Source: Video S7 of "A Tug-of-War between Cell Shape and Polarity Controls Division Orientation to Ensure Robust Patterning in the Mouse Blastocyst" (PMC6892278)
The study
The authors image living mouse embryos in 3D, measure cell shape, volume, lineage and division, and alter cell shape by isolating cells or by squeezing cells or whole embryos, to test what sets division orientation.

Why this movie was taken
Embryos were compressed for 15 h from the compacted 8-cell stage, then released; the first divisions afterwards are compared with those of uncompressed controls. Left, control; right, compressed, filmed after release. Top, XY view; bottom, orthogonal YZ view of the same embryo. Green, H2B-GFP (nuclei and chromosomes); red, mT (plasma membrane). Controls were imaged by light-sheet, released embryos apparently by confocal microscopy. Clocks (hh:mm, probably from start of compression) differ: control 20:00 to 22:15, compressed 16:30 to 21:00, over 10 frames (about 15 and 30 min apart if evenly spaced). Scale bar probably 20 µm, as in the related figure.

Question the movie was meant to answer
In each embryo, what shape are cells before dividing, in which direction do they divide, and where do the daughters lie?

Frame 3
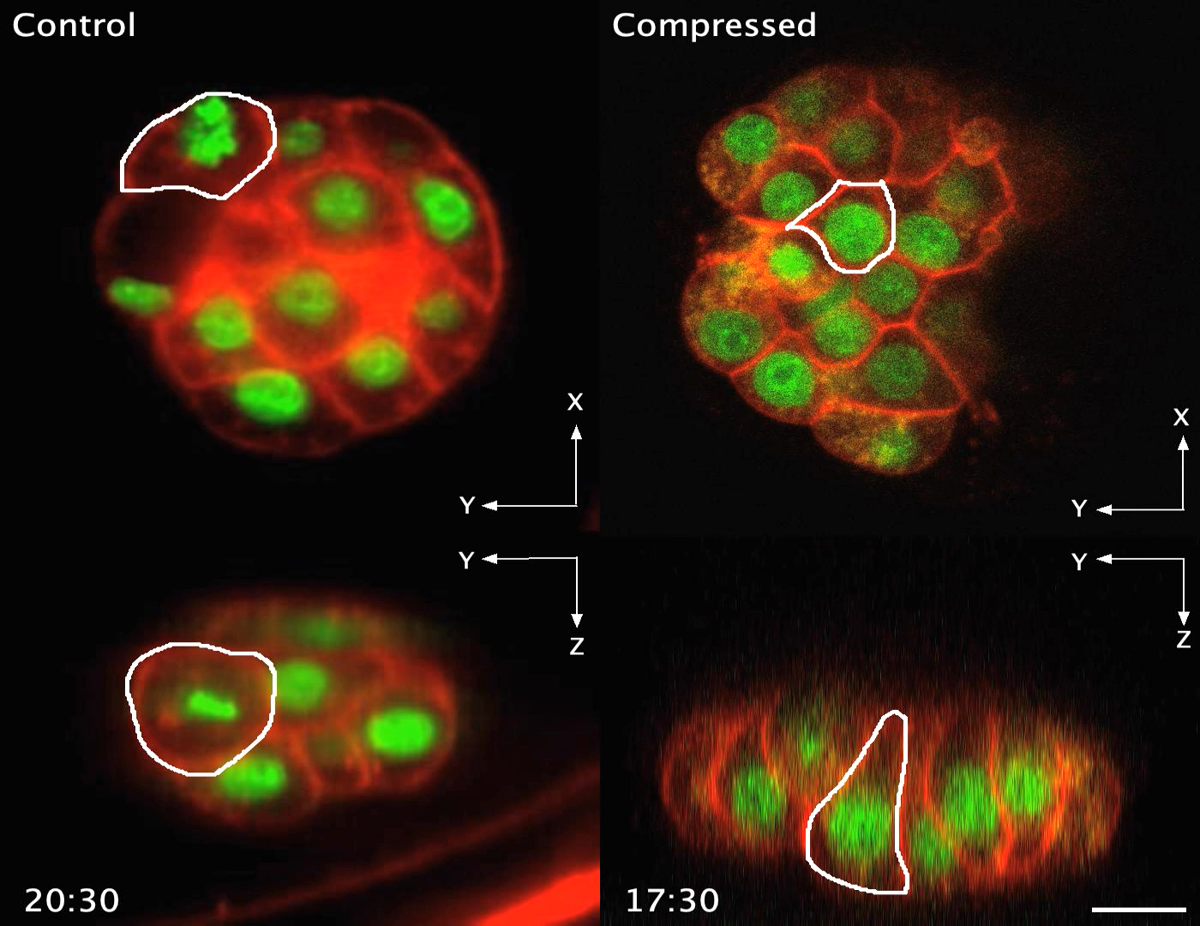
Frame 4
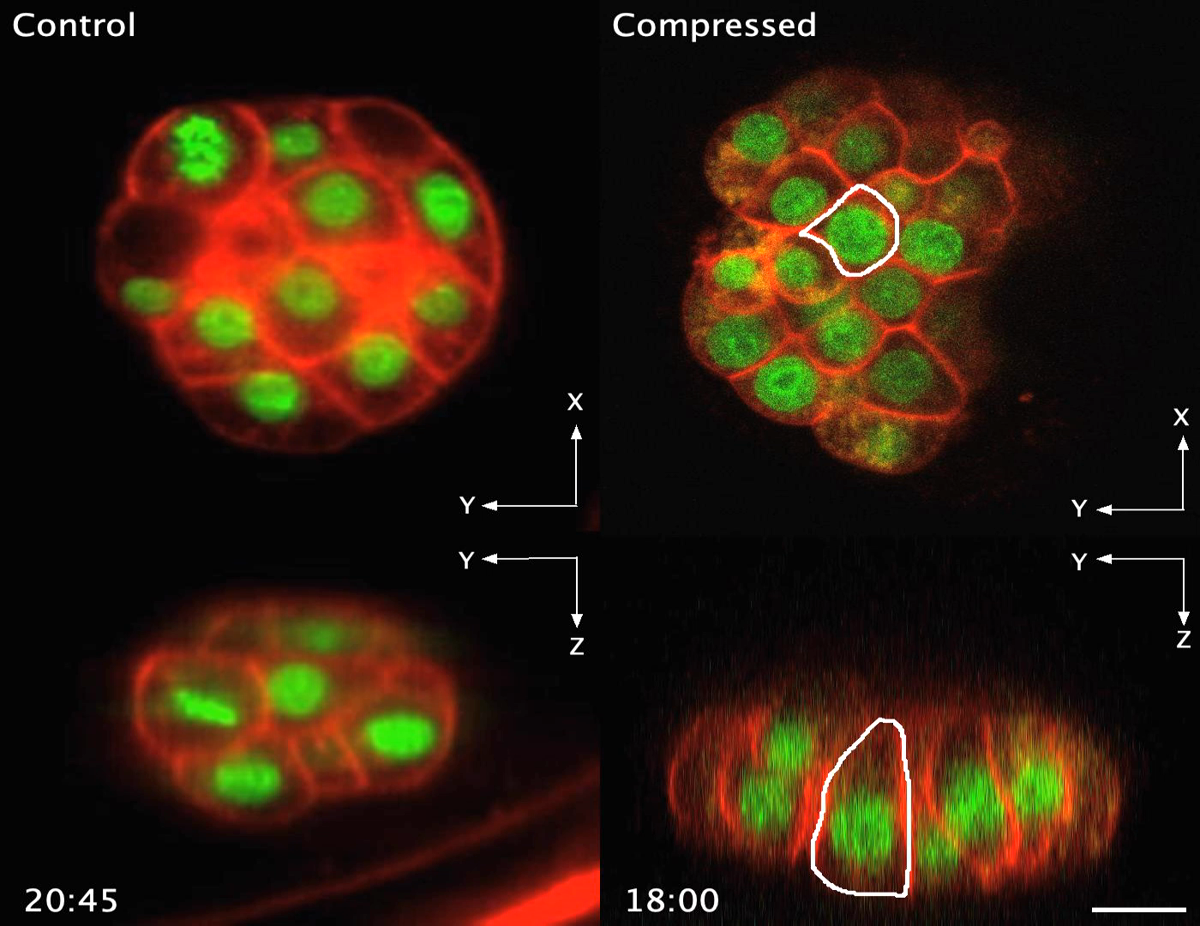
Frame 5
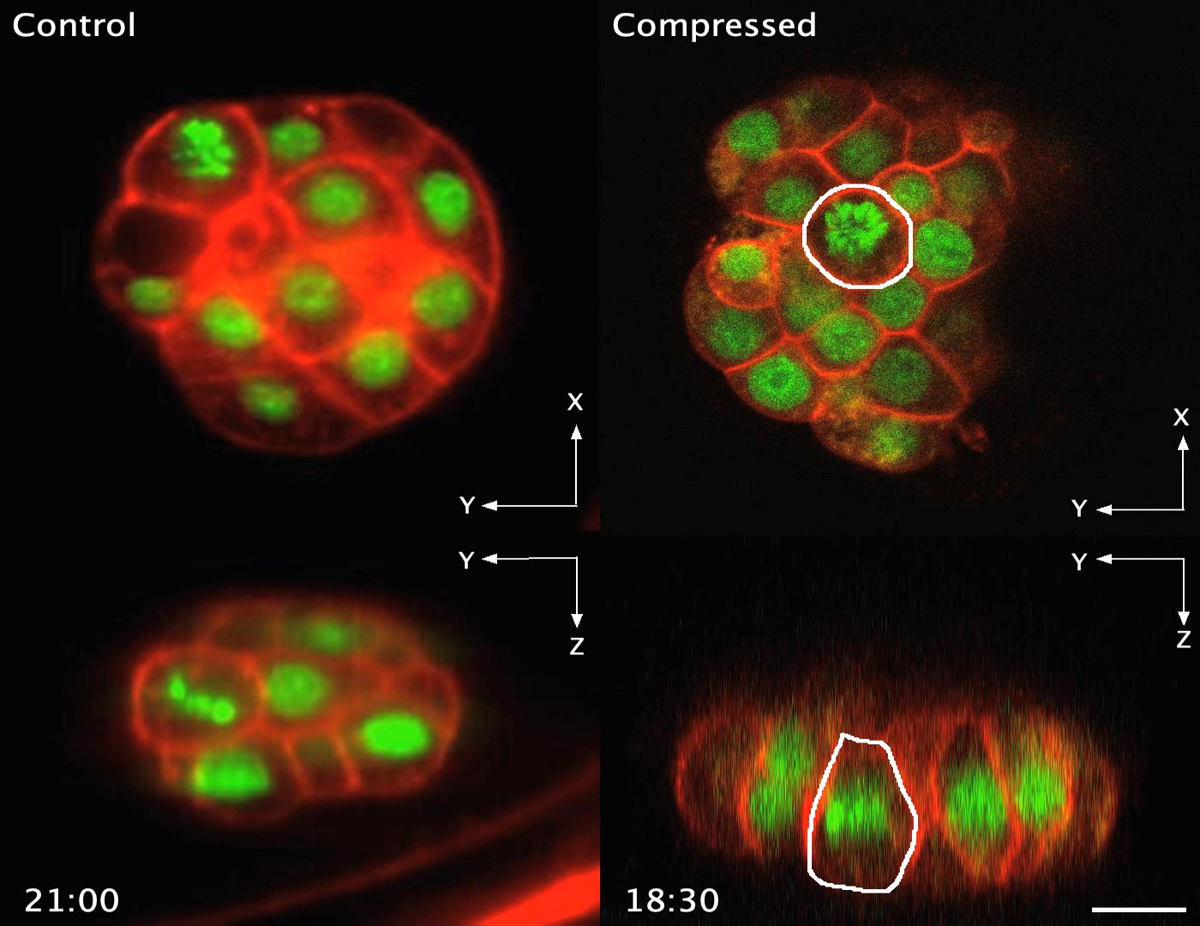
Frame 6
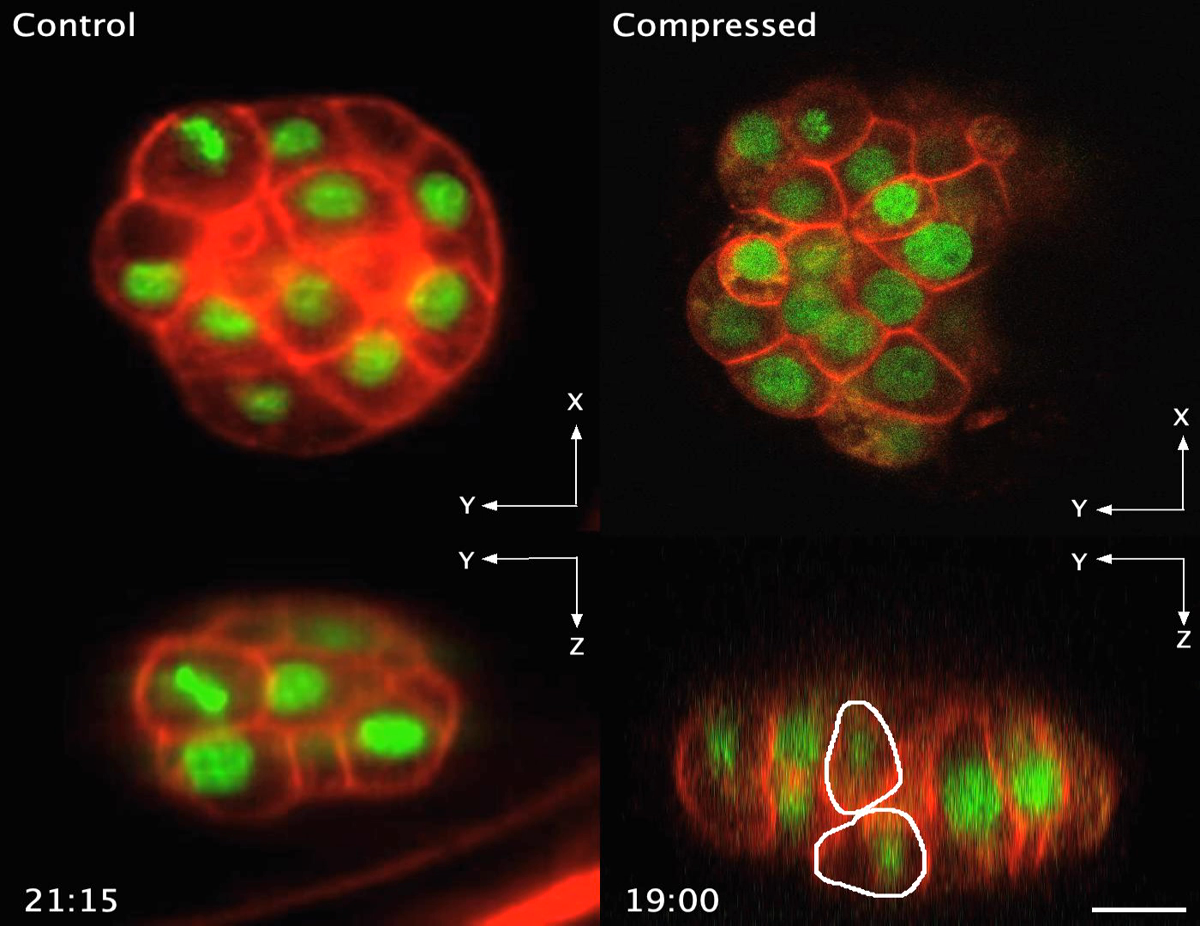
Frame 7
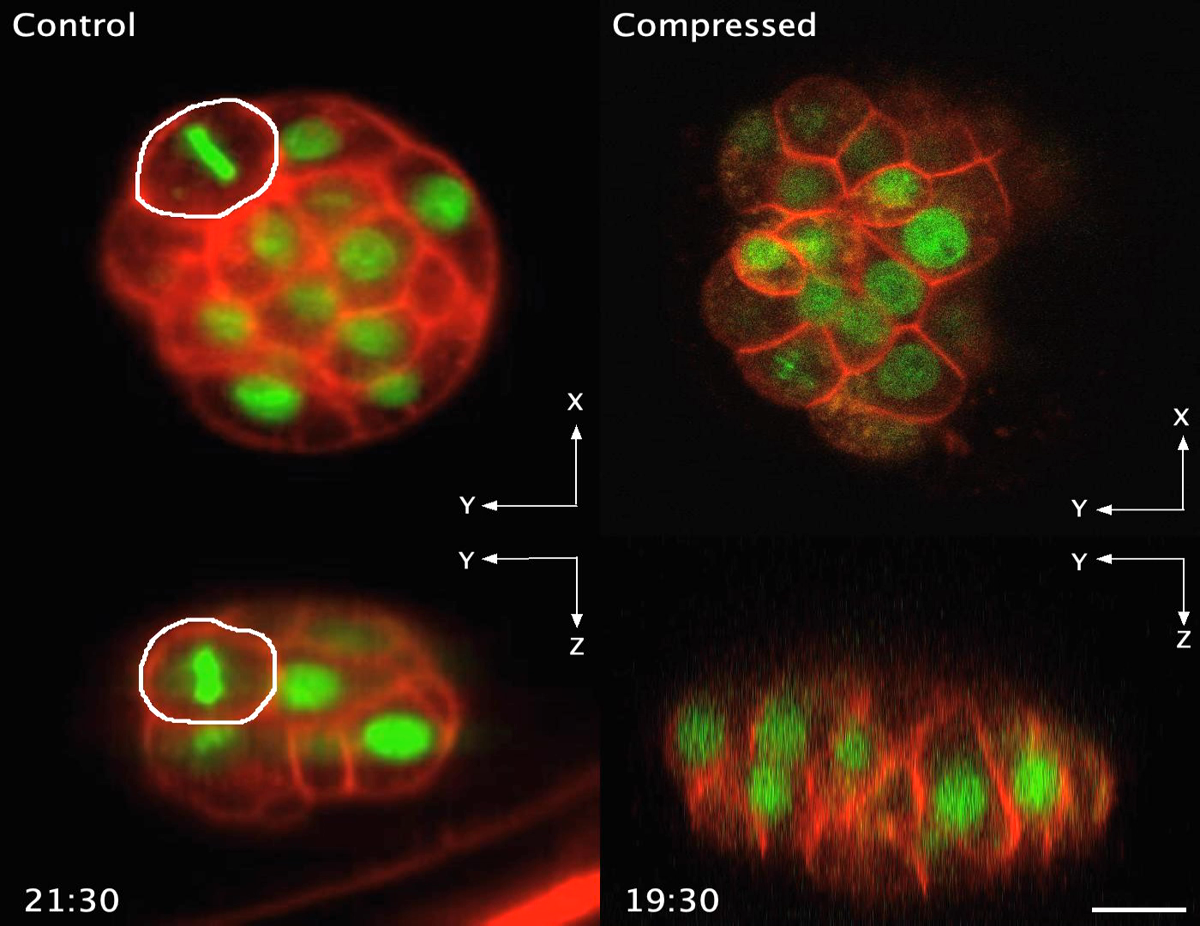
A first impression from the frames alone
Metaphase spindle turns from mainly Z to mainly XY before anaphase. Seen: the chromosomes look like a face-on mass in XY and a nearly level bar in YZ at 20:30. The bar tips progressively, then stands as one straight plate in both views at 21:30, and the sets separate along that new axis by 21:45. The early plate would have predicted a different division axis. Inference: the rounding or already rounded cell corrected its spindle towards the surface, perhaps from cortical cues kept from its earlier stretched shape. Most of the turn falls in the last 30 min and includes the interval in which the XY section changes and the cell rises, so rotation of the whole cell could contribute.

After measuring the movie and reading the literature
Chromosome plate swings within the surface before division
In one outer cell of one normal mouse embryo, the chromosome plate swung by roughly 75 degrees before dividing, but the division axis was already about parallel to the embryo surface, so the swing changed the direction along the surface and not whether a daughter would go inside.

This rests on one cell, without a spindle marker, so why it turned is untested. An outer cell beside the cavity of a normal mouse embryo rounds up, holds its chromosomes in a bar for about an hour and divides into two surface cells. The first reader noticed that the bar swung before the chromosomes parted. It did, in 1 of 1 outlined control cell. Combining the two sections gives a plate normal, taken as the spindle axis, leaning about 15, 20, 21-28, 44 and 85 degrees from Z between 20:30 and 21:30. The swing totals 77 degrees, 41 of them in the last 15 minutes. The chromosomes part within 9 degrees of the final axis.

The embryo did not turn: the rest of the YZ section registers within 1 degree, and the test recovers an imposed 12 degrees. The XY section does shift at 21:30, but the YZ section is unchanged across that step.

The reader's explanation, a correction towards the surface, does not hold. The cell sits near the equator, so Z already runs along the surface. The axis stayed 79-90 degrees from the embryo radius, apart from one threshold at 20:30 giving 62-65, and turned about an axis 2-15 degrees from that radius. Either orientation should have given two outer daughters.

The final axis lies 7-14 degrees from the outlined cell's long axis in XY. From 20:45 to 21:15 the early axis lay along a shorter dimension, about 92-97 against 137-140 pixels. At 20:30 that ordering is unsafe: 127 against 154 pixels, and the plate measures shorter in Z than in XY, so Z may be compressed. Turning towards the long axis is my inference. Rolling of the whole round cell, which rises meanwhile, cannot be excluded. Some chromosomes look clumped before 21:15, so only the last step is safely a metaphase turn.

Figure 6E shows this cell at 20:30 and 22:00 only; the passages read do not mention the swing, and the paper's angle method would miss it. A mouse 8-cell study states that formed spindles keep their orientation. Metaphase reorientation is known in flies, and later, ring-linked alignment in worms and mouse zygotes. What is left as new is a single pre-anaphase turn in a mouse 32-cell outer cell. Recurrence is open: in S6, a compressed-released embryo, 1 of 2 plates held and 1 changed.

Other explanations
1. Whole-cell rolling carries the plate (about 35%). For: the cell is round and rises (plate z 690 to 677 px), the nucleus below it leaves the YZ section, and no internal landmark excludes it. Against: the rest of the embryo does not rotate and the outline's XY long axis turns only 7°, weak tests for a round cell. 2. Embryo rotation or changed sectioning makes a false turn (about 7%). For: the XY section shifts at 21:30. Against: the YZ section is unchanged across the key step (0.976 at 0°), and a flat plate's orientation does not depend on which parallel section cuts it. 3. Prometaphase chromosomes rearranging rather than a formed spindle turning (about 10% as full explanation, more likely for the part before 21:15). For: clumped chromosomes at 20:45-21:00. Against: a compact bar at 21:15 still turns 41° by 21:30. 4. Correction from an apico-basal axis to the surface, the first reader's idea (under 10%). For: only the one threshold giving 62-65° to the radius at 20:30. Against: five of six thresholds there, and all at later frames, give 79-90°. These overlap, so they need not add to 100%.

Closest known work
Nearest: PMC2781390 (opened at passages), tubulin-GFP at the mouse 8-16 transition every 20 min; states that once the spindle formed in prometaphase its orientation did not change until telophase. Same animal and question; earlier stage, opposite statement. What is left as new: one 32-cell-stage outer cell whose plate turned, within the surface plane, before anaphase. PMC11165716 (opened at passages): in Drosophila epithelium stress and metaphase elongation reorient divisions in metaphase; same kind of event, different animal. PMC11194556 (opened at passages): in C. elegans spindles off the long axis are corrected during anaphase by the cytokinetic ring, and compressed mouse zygotes align with the long axis as the ring ingresses; same outcome, later in division. PMC5300053 (opened at passages): the apical domain orients 8-cell spindles radially, scored at late metaphase/early anaphase. PMC12193269 and PMC7521479 (abstracts only): long prometaphase axis and interphase axis as predictors in cultured or proliferating cells.

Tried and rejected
Embryo rotation: at most 1° in YZ and 2° in XY, with a positive control. Threshold effects: stable apart from one outlier at 20:30 and 7° scatter at 21:00. Correction towards the surface: rejected, angle to radius barely changes. Repeat in the compressed half of this movie: a plate's XY trace went from about 123-138° to 40° to 33°, but it is nearly round in the first frame and possibly dividing by the third, so not counted. Movies S1, S2, S3 and S5 show no usable chromosome label in the frames viewed.

